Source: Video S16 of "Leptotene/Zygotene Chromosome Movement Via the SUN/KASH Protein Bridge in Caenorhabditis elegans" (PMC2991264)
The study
The authors film GFP-tagged SUN-1, an inner nuclear envelope protein, in germline nuclei of living adult worms in early meiotic prophase (the transition zone, leptotene/zygotene). They compare wild type with mutants in pairing, synapsis, meiotic regulation and recombination. SUN-1::GFP forms bright aggregates, small (foci) or large (patches), regarded as sites where chromosome ends attach to the envelope.

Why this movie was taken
It shows the spo-11(me44) mutant, not irradiated, which lacks the enzyme that makes meiotic DNA double-strand breaks. The only marker is SUN-1::GFP, shown in greyscale; chromatin is not labelled. Three panels side by side show three enlarged, independent nuclei. Worms were immobilised in levamisole. Each frame should be a maximum projection of optical sections 1 µm apart. The methods give one stack every 5 s for 15 min, but this file has 91 frames, so its frame interval is uncertain. Scale bar 2 µm.

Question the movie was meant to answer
How do SUN-1 aggregates behave (number, position, speed, paths, any contacts between them) when meiotic double-strand breaks are not made?

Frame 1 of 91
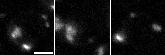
Chromosome ends in these early prophase nuclei are probably gathered under the nuclear envelope at sites reported by SUN-1::GFP. In work on wild-type worms, one end of each chromosome, carrying its pairing centre, attaches to SUN-1 in the inner membrane. SUN-1 binds ZYG-12 in the outer membrane, which recruits dynein, so microtubule motors outside the nucleus can drag chromosome ends along the envelope. This shuffling helps homologues meet and be tested before synapsis. SPO-11 makes the breaks that start recombination, but worms can pair and synapse homologues without them; the movie asks whether the attachment sites also form, travel and meet normally without breaks.

Aggregates have clearly formed without SPO-11. The first nucleus has a broad, lobed patch near a compact, brighter one, with two small foci across from them. The second has an uneven patch about 2 µm long, which may hold several attachments. The third has three well-separated aggregates of unequal brightness, suggesting unequal amounts of SUN-1. Some signals at the panel edges may belong to neighbouring nuclei, and projection can make aggregates at different depths seem to touch. A single frame cannot yet show whether dynein is moving them.

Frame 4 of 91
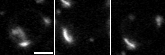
Chromosome attachment sites travel and meet in these nuclei without SPO-11, so making breaks is not required for either behaviour. In the third nucleus, the brightest aggregate slides about 1.3 µm along the envelope over three frame intervals, alternating between a compact spot and a line. The aggregate opposite holds nearly still, then jumps about 0.8 µm in the last interval, while the dim one barely shifts. Such unequal timing fits separate pulling, probably by dynein, better than rotation of the whole nucleus.

In the first nucleus, the two small foci become linked by a thread and then appear as one focus; its larger patch extends until it touches the compact aggregate. Both look like meetings of attachment sites, though projection could mimic contact and chromatin is unseen, so pairing cannot be inferred. The second nucleus's diffuse patch rounds up, then becomes a sharp arc. Attachments may be gathering and spreading along the envelope, or the patch may have moved from a face-on to an edge-on view.

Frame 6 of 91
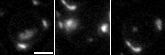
Attachment sites keep moving independently without SPO-11, and contact between them can be brief. In the first nucleus, the patch touches the compact aggregate for one more frame, then gathers into a bar about 1 µm from its earlier position with a dark gap between them. The two probably remained separate sites, or overlapped only in projection.

In the third nucleus, the dim focus that had barely moved jumps about 1.5 µm in one interval, then backs up slightly. It probably crosses the near or far face of the envelope. Meanwhile the brightest aggregate slides and lengthens along the nuclear contour, and the one opposite shifts only about 0.4 µm, again fitting separate pulls, probably by dynein, better than whole-nucleus rotation.

The second nucleus's arc broadens from one end into a diffuse patch over 1 µm away, favouring a move from an edge-on to a face-on part of the envelope over dispersal. Its small focus barely moves. A bright aggregate also enters opposite, possibly from a neighbouring nucleus.

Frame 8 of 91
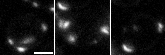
Large SUN-1 patches come apart in two nuclei, supporting the earlier guess that a patch can hold several attachment sites that are pulled separately. In the first nucleus, the diffuse patch divides into two within one interval. One part then sharpens into a compact focus beyond the bright aggregate, about 1.8 µm from its former partner. All of this nucleus's other signals shift together by about 0.5 µm and partly return, so that motion is drift of nucleus or worm; the separation is additional to it.

In the second nucleus, the patch sends out a dim tail that becomes a distinct aggregate about 1.6 µm away, while its bright core appears to join the small neighbouring focus. Sites thus seem to exchange partners without SPO-11, probably as dynein pulls them along the envelope, although projection could mimic the contact.

In the third nucleus, the long aggregate shortens to about two-thirds its length and slides about 0.6 µm, while the others barely move.

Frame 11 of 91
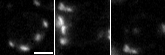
Attachment sites in the first two nuclei redistribute along the envelope without SPO-11. In the first nucleus, the former half of the split patch barely moves at first, then travels about 1 µm over two intervals and condenses into a focus approaching the aggregate farther along the contour. Its distance from its old partner grows from about 1.8 to nearly 3 µm, while the other signals shift 0.4 µm or less, so this site was probably pulled separately.

In the second nucleus, the patch loosens into a focus and a diffuse part, meets again as a bright V, then resolves into two rods end to end. The aggregate it had shed slides nearly 1 µm to line up with them. Several attachments probably regroup here without fully fusing.

The third nucleus's brightest aggregate rounds up, then stretches into two lobes. A signal at the second panel's edge copies it frame by frame, so it is probably the same aggregate seen in overlapping crops of neighbouring nuclei, and should not be counted twice.

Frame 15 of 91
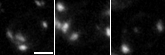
Attachment sites can reverse course without SPO-11. In the first nucleus, the site that had travelled nearly 3 µm from its former partner turns back, covering about 1.9 µm in quick steps around one slow interval, until the two lie just over 1 µm apart. It broadens inside the contour, so it probably crosses the face of the envelope and passes the bright aggregate at another depth. The focus it had been approaching stays still, which again fits separate pulling. Such back-and-forth travel lets a chromosome end revisit partners, though pairing itself is unseen.

In the second nucleus, the two rods overlap, then loosen into unequal, still-touching masses. The aggregate aligned with them holds nearly still for three intervals, then jumps about 1 µm in the last, so that alignment was temporary.

In the third nucleus, the two-lobed aggregate becomes a bar, then a compact spot after sliding about 1 µm, so its lobes stay together while the dim focus barely moves.

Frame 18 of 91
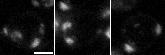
The first nucleus's attachment sites now move in opposite directions along the envelope, strong evidence against whole-nucleus rotation. Its bright aggregate first stretches, with one end advancing while the other stays put, then slides as a curved bar before shortening, covering about 1.5 µm in all. The uneven start suggests dynein pulls part of a multi-attachment patch and the rest follows. The focus farther along the contour moves about 0.5 µm the opposite way, dimming as it elongates, so their separation halves from about 3.4 to 1.6 µm.

The site that had turned back now meets its former partner end to end, forming one arc for a single frame before a gap reopens. If this was not just overlap in projection, re-encounters without SPO-11 can also be brief.

In the second nucleus, the touching masses separate, and the lower aggregate nears the brighter mass before jumping about 0.7 µm away. The third nucleus is quieter, with shifts of about 0.5 µm or less.

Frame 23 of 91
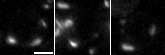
The two former partners in the first nucleus meet again and stay joined for longer than before. They draw up side by side over three intervals, form one continuous bar about 1.4 µm long, then tighten into a compact aggregate with a brighter peak that carries roughly the two sites' combined signal. That conserved signal and shared shortening suggest real association, though two frames cannot establish fusion or pairing, and most of the aggregate's small final shift is drift shared with the other signals. Meanwhile the bright aggregate opposite slides about 0.5 µm along the contour, then abruptly reverses by about 0.6 µm.

The third nucleus's dim focus leaves its quiet state, zigzagging in steps of about 0.5 to 1.6 µm if it is one focus throughout. The aggregate on the far side of that nucleus jumps about 0.9 µm inward in one interval and dims, probably moving onto the envelope's face. The large aggregate bends into a hook and straightens without splitting; the second panel's upper signal copies this, so it is probably the same aggregate.

In the second nucleus, the lower aggregate moves steadily away from the middle mass, their separation growing from about 1.6 to 2.3 µm.

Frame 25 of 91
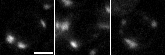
In the first nucleus, the bright aggregate continues its reversal, travelling about 0.9 µm and then 0.6 µm along the envelope toward the joined former partners. The gap between them roughly halves, from 2.6 to 1.4 µm, without contact. The small foci stay in place, so this is a pull on one site, probably by dynein. The former partners remain a single compact aggregate, which strengthens the case for real association, though pairing is still unseen.

In the third nucleus, the aggregate opposite the large one resolves into two foci about 0.9 µm apart. One then rounds up while a much fainter signal lies about 1.1 µm away, so a minor attachment has probably been pulled off. The large aggregate bends into a V and then tapers without dividing.

A second faint signal about 1 µm from the dim focus there means the earlier zigzag may have confused two foci. The second nucleus's middle mass drifts about 0.5 µm; its lower aggregate stays still.

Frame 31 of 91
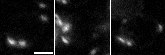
In the first nucleus, two attachment sites now settle side by side along the envelope. The approach seen before slows sharply: their centres close only from about 1.4 to 1.1 µm, with a faint bridge but no clear merging. One of the pair shows two parallel rods for several frames, consistent with a patch holding more than one attachment. The nearby small focus instead moves about 0.8 µm, stretches into a line roughly 1 µm long, then becomes compact again, as if pulled unevenly.

The second nucleus's lower aggregate reverses, travelling about 1 µm in uneven steps. It comes to about 1.3 µm from the middle mass without touching, while a rod-shaped signal meets that mass from the other side.

In the third nucleus, the large aggregate separates into two lobes, regroups, then slides about 0.8 µm in the last interval and narrows into a two-lobed line. The lobes travel side by side here, which linkage would explain, but separate attachments pulled the same way would look identical. The dim focus barely moves.

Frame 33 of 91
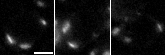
Joined or neighbouring attachment sites part in all three nuclei, so contacts without SPO-11 remain reversible. In the third nucleus, the two lobes come apart: one jumps about 1 µm along the envelope in the first interval while the other shifts only about 0.5 µm. Their centres go from about 0.9 to 1.5 µm apart, with a dark gap between, so they were probably separate attachments that dynein now pulls unequally rather than one linked unit. Both round up and dim, perhaps turning more face-on, while the dim focus barely moves.

In the first nucleus, the side-by-side pair waits one interval, then widens from about 1.1 to 1.7 µm. One site flattens along the contour as it leaves, so they had settled close without fusing.

In the second nucleus, the middle mass stays still as the rod beside it disappears from that spot. The lower aggregate pauses, then jumps about 0.9 µm away, another reversal.

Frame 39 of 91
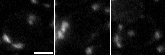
Sites that had just parted are drawn back together in two nuclei, so separation without SPO-11 is as reversible as contact. In the second nucleus, the lower aggregate reverses again and jumps twice with a pause between, cutting its distance to the middle mass from about 2 to 0.9 µm. They end as a continuous chain, though association is shown only in the last frame. In the first nucleus, the separated pair closes from about 1.7 to 1.4 µm, mostly in one interval, until their tips touch. The small focus resolves into two dimmer lobes that move inward and turn around each other, probably two attachments on the envelope's face.

In the third nucleus, the two former lobes stay about 1.5 µm apart while moving about 1 and 0.7 µm in opposite directions, supporting independent pulls by dynein. A small focus briefly joins one by a thread. It may be the dim focus, which vanished from its spot, or a minor attachment drawn out.

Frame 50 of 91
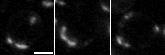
In the second nucleus, attachment sites can stay grouped even without SPO-11: the chain formed in frame 39 remains together across this interval, apart from thin gaps, strengthening the case for association. It also remodels. Its lower part narrows, then shows two parallel strands, and finally its tip advances about 0.6 µm, drawing the chain into a three-part arc along the envelope. Dynein probably slid one of several attachments ahead of the rest.

In the third nucleus, the inner of the two former lobes vanishes from the envelope's face between frames 42 and 43, and a focus of similar signal appears about 1.3 µm away on the lower envelope, so it is probably the same site. It then repeatedly approaches and leaves the large left aggregate, their separation going from about 1.7 to 1.2, then 2.1, then 0.9 µm, ending in contact with its former partner. The aggregate across the nucleus stays put, then runs about 1.4 µm along the envelope in frames 47–50. The small focus earlier joined by a thread has moved off, and with another small focus probably forms the two-lobed patch above.

The first nucleus's side-by-side pair touches near frame 44 (centres about 0.8 µm apart), then opens to about 1.7 µm and partly closes. A third focus appears briefly beside it; the lower site then lengthens to about 1.5 µm, so it may have absorbed that focus.

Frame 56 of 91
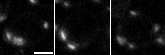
Attachment sites keep meeting and parting without SPO-11, and contacts of quite different lengths occur side by side. In the third nucleus, the lower focus leaves the large aggregate in one interval, their separation jumping from about 0.9 to 2.5 µm. It returns gradually to about 1.8 µm, then both move inward and appear as two parallel lobes for one frame before parting to about 1.2 µm. The two-lobed patch above instead resolves into two foci about 0.7 µm apart, bridges again and condenses into one.

In the second nucleus, the three-part chain becomes two segments, probably because its upper two attachments close up. Their centres then stay about 1.2 to 1.5 µm apart, so the grouping persists.

In the first nucleus, the lower site broadens, probably turning face-on. Its partner jumps nearly 1 µm along the envelope and mostly returns, ending in contact. The small focus travels about 1.4 µm and sharpens, probably moving from the envelope's face to its edge. These uneven displacements fit separate dynein pulls.

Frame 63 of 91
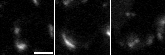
Attachment sites without SPO-11 still exchange partners and regroup. In the first nucleus, the long-paired sites finally part: the upper one stretches, its dim head draws away and a small lobe seems to stay with the lower site, as if dynein pulled one attachment out of a shared patch. That head rounds into a focus and the separation reaches about 2.3 µm. In the last interval the focus slides back nearly 0.9 µm and the lower site moves about 0.5 µm the same way, narrowing the gap to about 1.8 µm.

In the second nucleus, the two segments join into one smooth arc about 2 µm long that persists, so this grouping tightens, although projection cannot show whether they fused.

In the third nucleus, the lower focus merges with the large aggregate into a broad, lobed patch that slides inward and dims, probably turning face-on. The focus on the far side seems to merge with another for two frames, but that second signal lies well outside this nucleus's faint rim and belongs to a neighbour. Both emerge with their signal about unchanged, so this is overlap, not a meeting of attachment sites, and the nucleus's own focus simply slides along its rim. The upper focus stretches into two faint lobes.

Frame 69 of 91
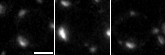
The second nucleus's grouped attachment sites travel as a unit without SPO-11, advancing unevenly, front first. The arc shortens and thickens, briefly showing two strands. Its upper end then advances about 0.8 µm in one interval while its lower end stays put, stretching it to about 2.2 µm. A narrowing suggests two attachments in line, but the rear then catches up and the group condenses into a bright mass, over 1 µm from its start. Dynein probably pulls a leading site while linkage holds the rest, though separate pulls in one direction could look similar.

In the first nucleus, the upper focus stays nearly still, then slides about 0.6 and 1 µm, widening the long-paired sites' separation from about 1.8 to 3 µm. The lower site briefly puts out a small lobe and draws it back.

In the third nucleus, the face-on patch condenses toward the envelope's edge, and the upper lobes become one focus. The focus on the far rim runs nearly 2 µm up the envelope, about 1.5 µm of it in the first interval, then turns back, passing close to signals of the neighbouring nucleus outside the rim.

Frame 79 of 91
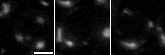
In the first nucleus, the main attachment sites circulate the same way around the envelope. The upper focus runs roughly 3 µm along the contour, the lower site about 1.9 µm and the aggregate opposite about 1.2 µm, fastest together between frames 72 and 74, while the two long-paired sites change separation only from about 3 to 2.3 µm. A partial turn of the nucleus may contribute, but so could coordinated motors; nuclear rotation like that of mouse cells was not seen in worms in earlier work (PMC6823321). Turning in the plane of view is not the whole explanation: the opposite aggregate moves from the edge onto the envelope's face, and a dim lobe drops behind the lower site, ending about 1.5 µm from it and 0.9 µm from the arriving focus, a possible partner exchange without SPO-11.

The second nucleus's long-lasting mass grows a foot, then splits by frame 79 into a rod and a focus about 1.4 µm apart. The sites had evidently not fused irreversibly, and dynein probably pulls one out.

In the third nucleus, the large aggregate spreads inward, sweeps about 1.3 µm along the envelope, apparently overtaking the small focus beside it, thins into an edge-on arc, then partly returns.

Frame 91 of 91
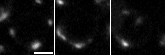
Attachment sites are still moving, meeting and parting as the movie ends, so these nuclei show no sign of settling into one stable cluster without SPO-11. In the first nucleus, the lagging lobe seems to rejoin the lower site, so the suggested partner exchange did not happen. The arriving focus instead creeps to about 1.9 µm from that site, then jumps back about 1.2 µm along the envelope between frames 87 and 89, leaving them about 2.8 µm apart. The lower site barely moves in that jump, so the pull is again local, probably by dynein.

In the second nucleus, the rod and focus briefly rejoin as a chain, then the focus slides about 1 µm away toward a dim focus, acquiring a faint link to it, while the rod shows two segments.

In the third nucleus, the large aggregate condenses. The right-hand focus slides about 0.9 µm toward the nearly still upper focus, then moves inward and dims, probably turning face-on, without contact.

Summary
In these nuclei, SUN-1::GFP aggregates probably mark chromosome ends that cytoplasmic dynein drags along the envelope through SUN-1 and ZYG-12; neither motors nor chromatin are visible. The frame interval is uncertain (7.5 min in all at 5 s per frame, 15 min at 10 s), so I give frames.

Separate sites move unequally from the start (frames 1–6). Patches split and regroup by frames 8–11, and sites reverse course in frames 11–15. In the first nucleus, former partners re-meet and stay joined in frames 18–25, and a side-by-side pair forms by frame 31, oscillates, then parts by frame 63. The second nucleus's chain forms at frame 39, tightens into an arc and splits by frame 79. The third nucleus's large aggregate divides by frame 33; a focus, probably one of its own halves, repeatedly visits the rest from frame 43 and joins it by frame 63. Much of the first nucleus circulates one way in frames 69–79. Movement, meeting and parting continue to frame 91.

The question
Partly answered. Without SPO-11, aggregates form, move and exchange contacts throughout. Each nucleus usually shows about three to five resolvable aggregates, fluctuating as patches split and join; merging through projection makes this a minimum. They mostly follow the envelope in stop-and-go paths with reversals. Typical steps are about 0.2 µm per interval and the largest about 1.3–1.5 µm (frames 50–51, 63–64), or roughly 0.13–0.3 µm/s if intervals are 5–10 s; published worm values are about 0.125 µm/s on average and up to 0.4 µm/s (PMC6823321). Contacts last from one frame (15–18) to about 40 (39–79). Not every apparent contact counts: in frames 57–58 the third nucleus's far focus merely overlaps one in a neighbouring nucleus.

Breaks are therefore not required for these behaviours. In the paper's film of SUN-1::GFP in the *sun-1(ok1282)* background, where SPO-11 is present, three nuclei show similar numbers of resolvable signals (means 3.3–4.3, against 3.2–4.1 here) and similar median steps (0.22–0.24 against 0.21–0.24 µm per frame). These counts include drift and neighbouring nuclei, so they exclude only large differences; earlier work is cited as finding altered aggregate movement in *spo-11* mutants (PMC6823321). Contact duration was not compared, and pairing and synapsis cannot be judged here.

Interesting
Contact lifetimes differ widely: the second nucleus's group lasted about 40 frames, whereas others lasted one. In worms, chromosome ends generally stay associated for 1–3 min, sometimes longer (PMC6823321), so 40 frames (3.3 min at 5 s) would be long but not unknown. Long contacts might be matched homologues, or several attachments sharing one pull. I am moderately sure of the durations, unsure of the cause. Labelling one pairing centre, for example with ZIM/HIM-8 markers, in live *spo-11* and synapsis mutants would test this.

Patches often move one end first, stretching before the rear follows (frames 15–18, 63–69). This could reflect a leading attachment pulling linked neighbours. I am fairly sure of the stretching, less of the linkage; finer optical sections, dynein imaging and partial dynein depletion would help.

Sites in the first nucleus circulated together (frames 69–79) after long independent motion. Coordinated motors or a partial turn of the nucleus could do this; rotation has not been seen in worms (PMC6823321), and one site moved onto the envelope's face, so confidence in rotation is low. A chromatin or nucleolar marker would distinguish them. The second and third panels are overlapping crops of one field, so these two nuclei are direct neighbours, which helps recognise worm drift and signals belonging to another nucleus.

